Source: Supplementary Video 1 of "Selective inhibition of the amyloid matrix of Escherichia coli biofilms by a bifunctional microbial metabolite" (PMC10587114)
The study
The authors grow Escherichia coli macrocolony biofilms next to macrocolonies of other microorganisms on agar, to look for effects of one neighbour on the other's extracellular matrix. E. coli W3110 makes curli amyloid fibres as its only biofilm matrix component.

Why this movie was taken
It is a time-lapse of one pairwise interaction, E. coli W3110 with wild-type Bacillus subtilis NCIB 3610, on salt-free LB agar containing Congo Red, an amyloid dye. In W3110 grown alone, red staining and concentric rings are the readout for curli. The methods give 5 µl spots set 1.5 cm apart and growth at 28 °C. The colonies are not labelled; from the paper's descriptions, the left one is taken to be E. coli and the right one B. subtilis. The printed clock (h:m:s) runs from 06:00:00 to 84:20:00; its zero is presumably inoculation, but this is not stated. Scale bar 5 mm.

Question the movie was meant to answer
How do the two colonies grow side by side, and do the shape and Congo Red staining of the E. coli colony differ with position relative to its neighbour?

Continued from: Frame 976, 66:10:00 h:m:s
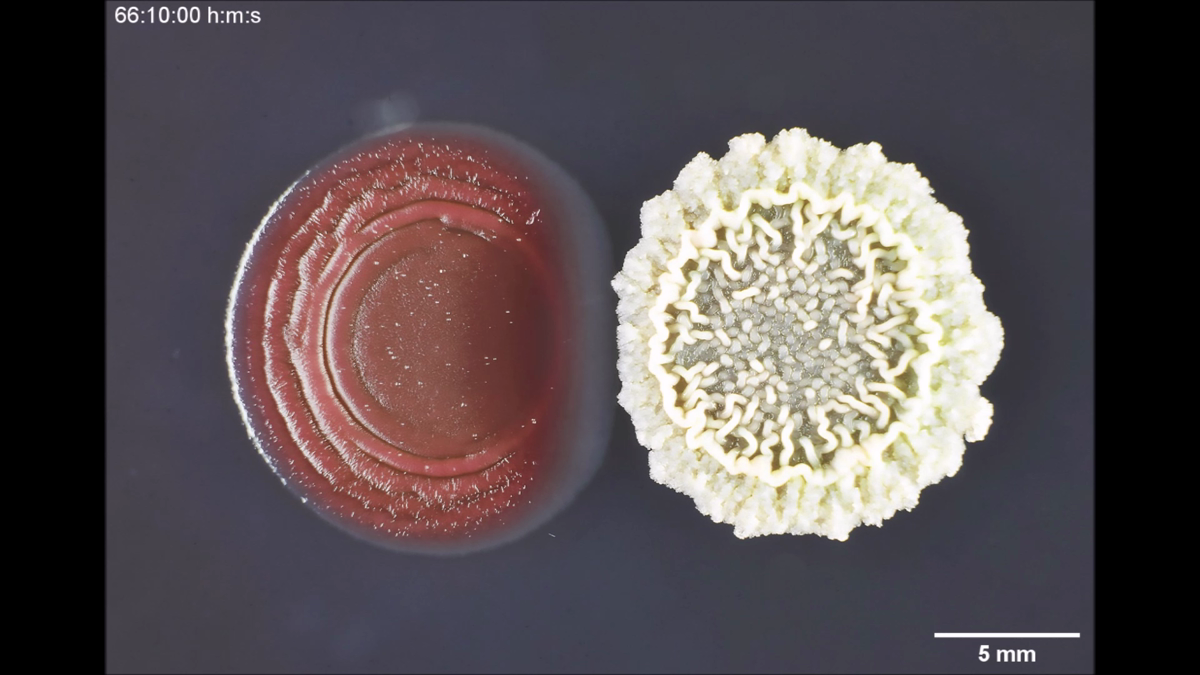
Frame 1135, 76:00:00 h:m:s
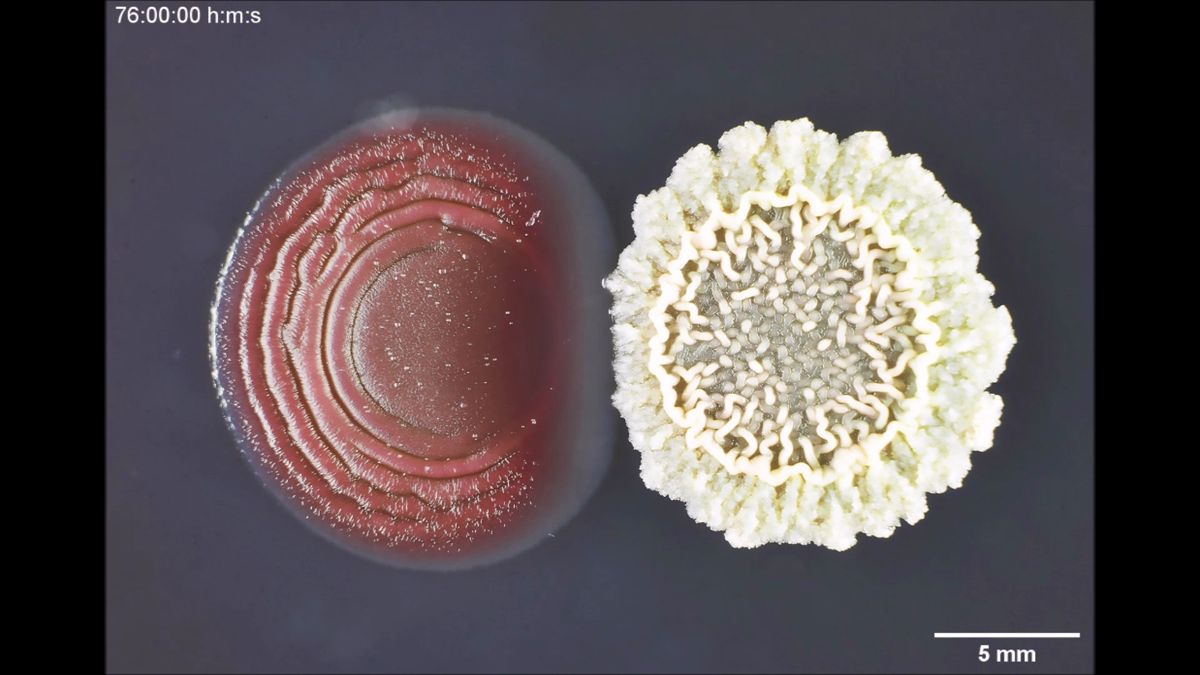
E. coli keeps adding rings as its curli-staining zone moves outward. The wavy third ridge becomes continuous around the far half, and a fourth rises in outgrowth that stained only recently, first as a faint line near 68 h and clearly by about 70 h, while the step inside the old footprint sharpens. Each ridge appears outside the last and then nearly holds its place, supporting buckling once enough curli has accumulated. All still fade toward B. subtilis.

E. coli gains about 0.5 mm on its far side and flanks, while on its facing side the crescent stays pale. B. subtilis gains roughly 0.4 mm on its free sides but only about 0.2 mm on its facing side, where by about 70 h its front meets E. coli's margin along most of its width. Its leading lobe then pushes slightly onto the thin outer edge, so E. coli's own limit can no longer be followed there. Contact comes some 30 h after the crescent formed, so it cannot have caused it.

B. subtilis's folds stay fixed but become slightly tinted, perhaps from Congo Red binding its own matrix, such as TasA fibres, or from pigment. A general change in lighting is unlikely, because the outer lobes and the bare agar do not redden with them.

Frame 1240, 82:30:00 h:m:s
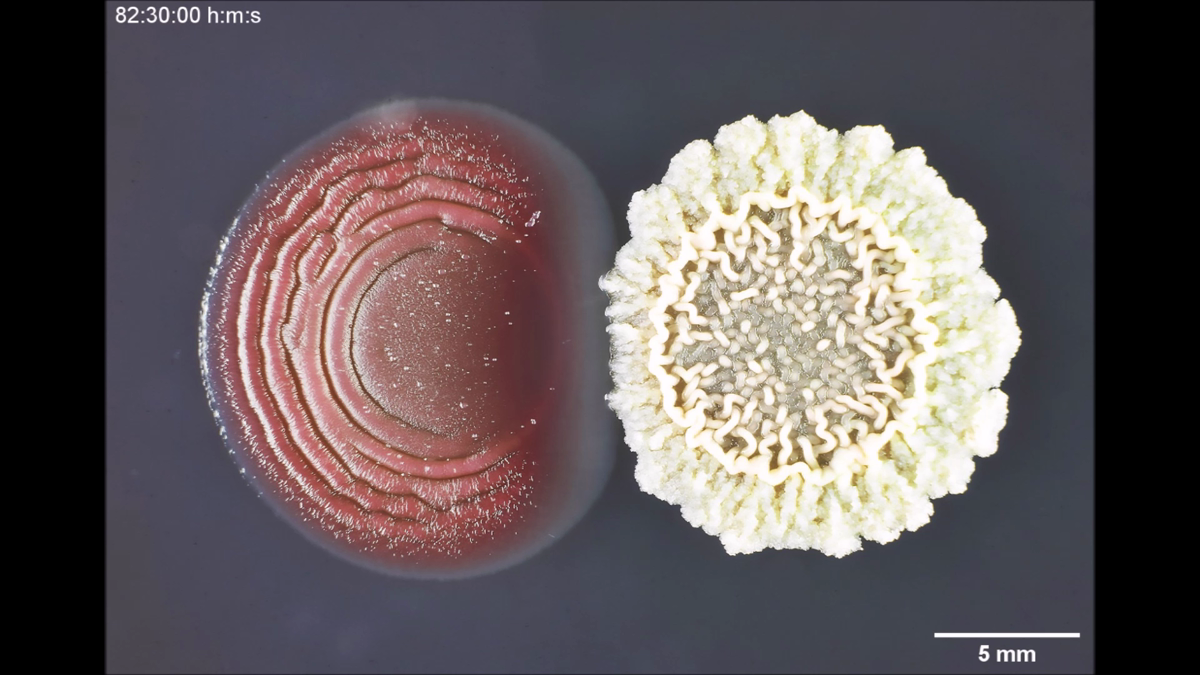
E. coli keeps its two-sided pattern with B. subtilis now against it. The far edge gains about 0.4 mm and the flanks about 0.3 mm, with Congo Red staining following behind. The fourth ridge sharpens and lengthens around the far half, and a rough band gathers outside it, perhaps the start of a fifth, while older ridges nearly hold position, fitting buckling of a layer already stiffened by curli. The facing crescent remains pale and smooth, and the stained biofilm just inside it stays duller and more purplish than the flanks.

B. subtilis pushes its facing lobes about 0.1 to 0.2 mm farther, so more of them now overlap E. coli's thin margin slightly; its free sides gain 0.2 to 0.3 mm. Contact brings no obvious new boundary or clearing of E. coli, so B. subtilis is not visibly killing or broadly overrunning its neighbour on this timescale. This fits a lasting, diffusible restraint on curli and spreading, although thin growth could contribute to the pallor. The movie cannot identify the molecule or separate reduced curli expression from blocked fibre assembly.

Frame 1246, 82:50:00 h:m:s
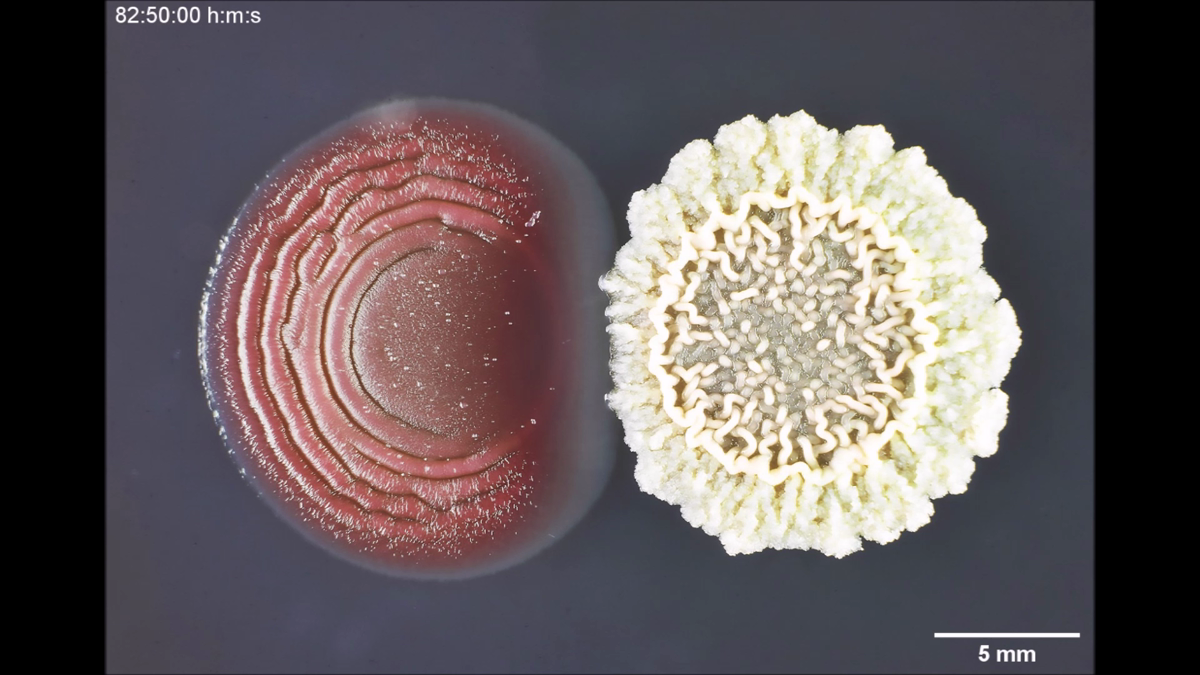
Neither colony visibly changes over these twenty minutes. At the recent pace, E. coli's far edge would gain only about 0.02 mm, too little to resolve here, so the unchanged margins do not mean growth has stopped. E. coli's ridges, its pale crescent and the contact with B. subtilis's facing lobes all persist, as do the folds of B. subtilis, with no sign of rapid killing or overgrowth.

The steady pattern shows E. coli's rings ending within stained biofilm, including the near part of the old footprint, rather than at the border of the crescent. Buckling therefore probably needs more than detectable curli, perhaps enough fibre through the layer's depth or continued growth to compress it. In other E. coli macrocolonies, matrix forms in the nutrient-starved upper layer and its architecture varies with depth and position (PMC6119863), which a view from above cannot show. The influence of B. subtilis may thus reach beyond the pale crescent, although Congo Red darkness does not measure fibre amount or organisation directly.

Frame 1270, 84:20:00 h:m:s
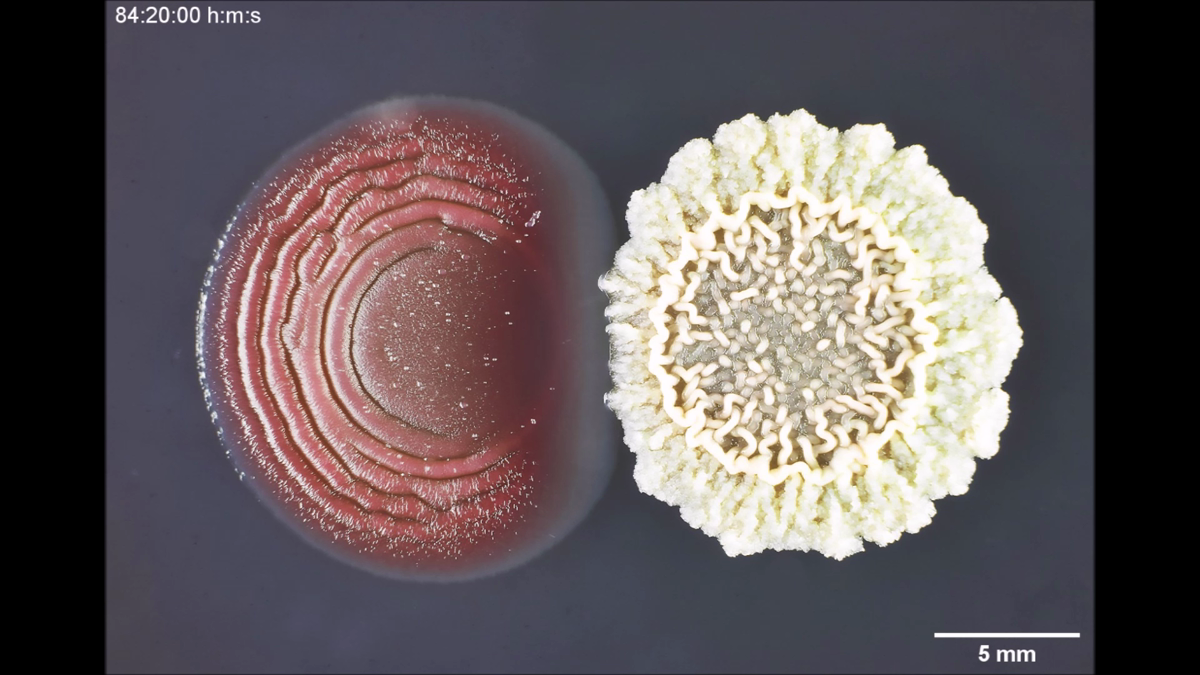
E. coli's free edge is still growing slowly: over 90 minutes its far side and flanks gain just under 0.1 mm, close to the recent pace, which supports reading the preceding standstill as too short an interval rather than a growth arrest. No new ring becomes distinct, and the facing crescent stays pale and smooth.

B. subtilis gains a similar sliver, at most, on its free lobes. Its folds hold position, and its contact with E. coli produces no visible clearing and no more than a shallow overlap of a few tenths of a millimetre.

The movie therefore ends with E. coli divided by position: curli-stained, buckled and spreading away from B. subtilis, but pale and stalled beside it, with duller staining just inside the pale zone. Because this asymmetry arose before contact, a diffusible inhibitor remains the likeliest cause, with nutrient depletion perhaps adding to the slow growth. In other work, B. subtilis inhibits growth and surface adhesion of E. coli's relative Salmonella through the diffusible antibiotic bacillaene (PMC9769773), so such an agent is plausible but untested here. Distinguishing reduced curli expression from blocked assembly would need a curli-gene reporter, and a B. subtilis mutant could help identify the agent.

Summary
Each species builds a surface biofilm by dividing in place, then spreading slowly. E. coli binds its cells with curli, which stains with Congo Red. B. subtilis makes its own matrix, known from other work to include exopolysaccharide and TasA. From 6 h both fill their footprints. E. coli's interior begins staining from about 12:30 and its old rim within the next hour, similarly on all sides, and from about 20 h staining follows the growing edge outward. B. subtilis becomes opaque by 12 h, folds radially after 23:30, then grows mainly as a lobed margin.

Between about 27 and 30 h, staining begins to lag in E. coli's facing outgrowth, and that edge then slows, while its far side keeps spreading and staining. Circular ridges rise in E. coli's curli-rich biofilm from about 47 to 49 h, successively outward to a fourth near 68 h, but fade toward B. subtilis. The margins first meet between about 62 and 66 h and along most of the front by 70 h. By 84:20 lobes of B. subtilis overlap E. coli's thin edge slightly, without broad overgrowth or visible killing. The asymmetry precedes contact by some 30 h, so something diffusible, nutrient depletion or both probably causes it.

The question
Yes: E. coli's shape and staining both depend on position relative to its neighbour. At 17:00 the colony is still symmetric. By 46:30 the facing side has a pale crescent, and at 76:00 and 84:20 it is flattened, pale and smooth opposite a stained, ridged far side. At the end, E. coli reaches about 8.5 mm from its original centre on the far side but only about 6 mm toward B. subtilis, whose front now covers that limit and whose own facing side is also shorter. The movie answers the positional question clearly for this pair. It answers the cause only partly, lacking a solo or mutant-neighbour control and any measure of curli expression or biofilm thickness.

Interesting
E. coli's near old rim, stained by 17:00, is still stained at 84:20, but from about 60 h it loses roughly a quarter of its redness and turns purplish, while the flanks of the same rim do not. B. subtilis may thus block new curli and later weaken existing staining. Moderately sure of the fading, unsure of its cause: fibres could be lost, or dye binding could fall, since Congo Red binds isolated curli less at higher pH (PMC4618944). A csgB reporter, CsgA immunoblots of sampled zones, a pH indicator and placing B. subtilis beside mature E. coli would test this.

E. coli's ridges also fade within stained biofilm, including the near old footprint. The neighbour's influence may therefore reach beyond the crescent, through less fibre in the depth or less compressive growth. The pattern is clear, though lighting favours far-side relief; the cause is uncertain. Cross-sections with fluorescent curli staining and thickness profiles could separate these.

B. subtilis's folds turn slightly pinkish from about 60 h and keep deepening, while its outer lobes do not, which argues against a lighting change. Dye bound to its matrix, perhaps TasA, or pigment is possible. Low confidence in the cause. Wild type and a tasA mutant grown alone with and without Congo Red would test it.

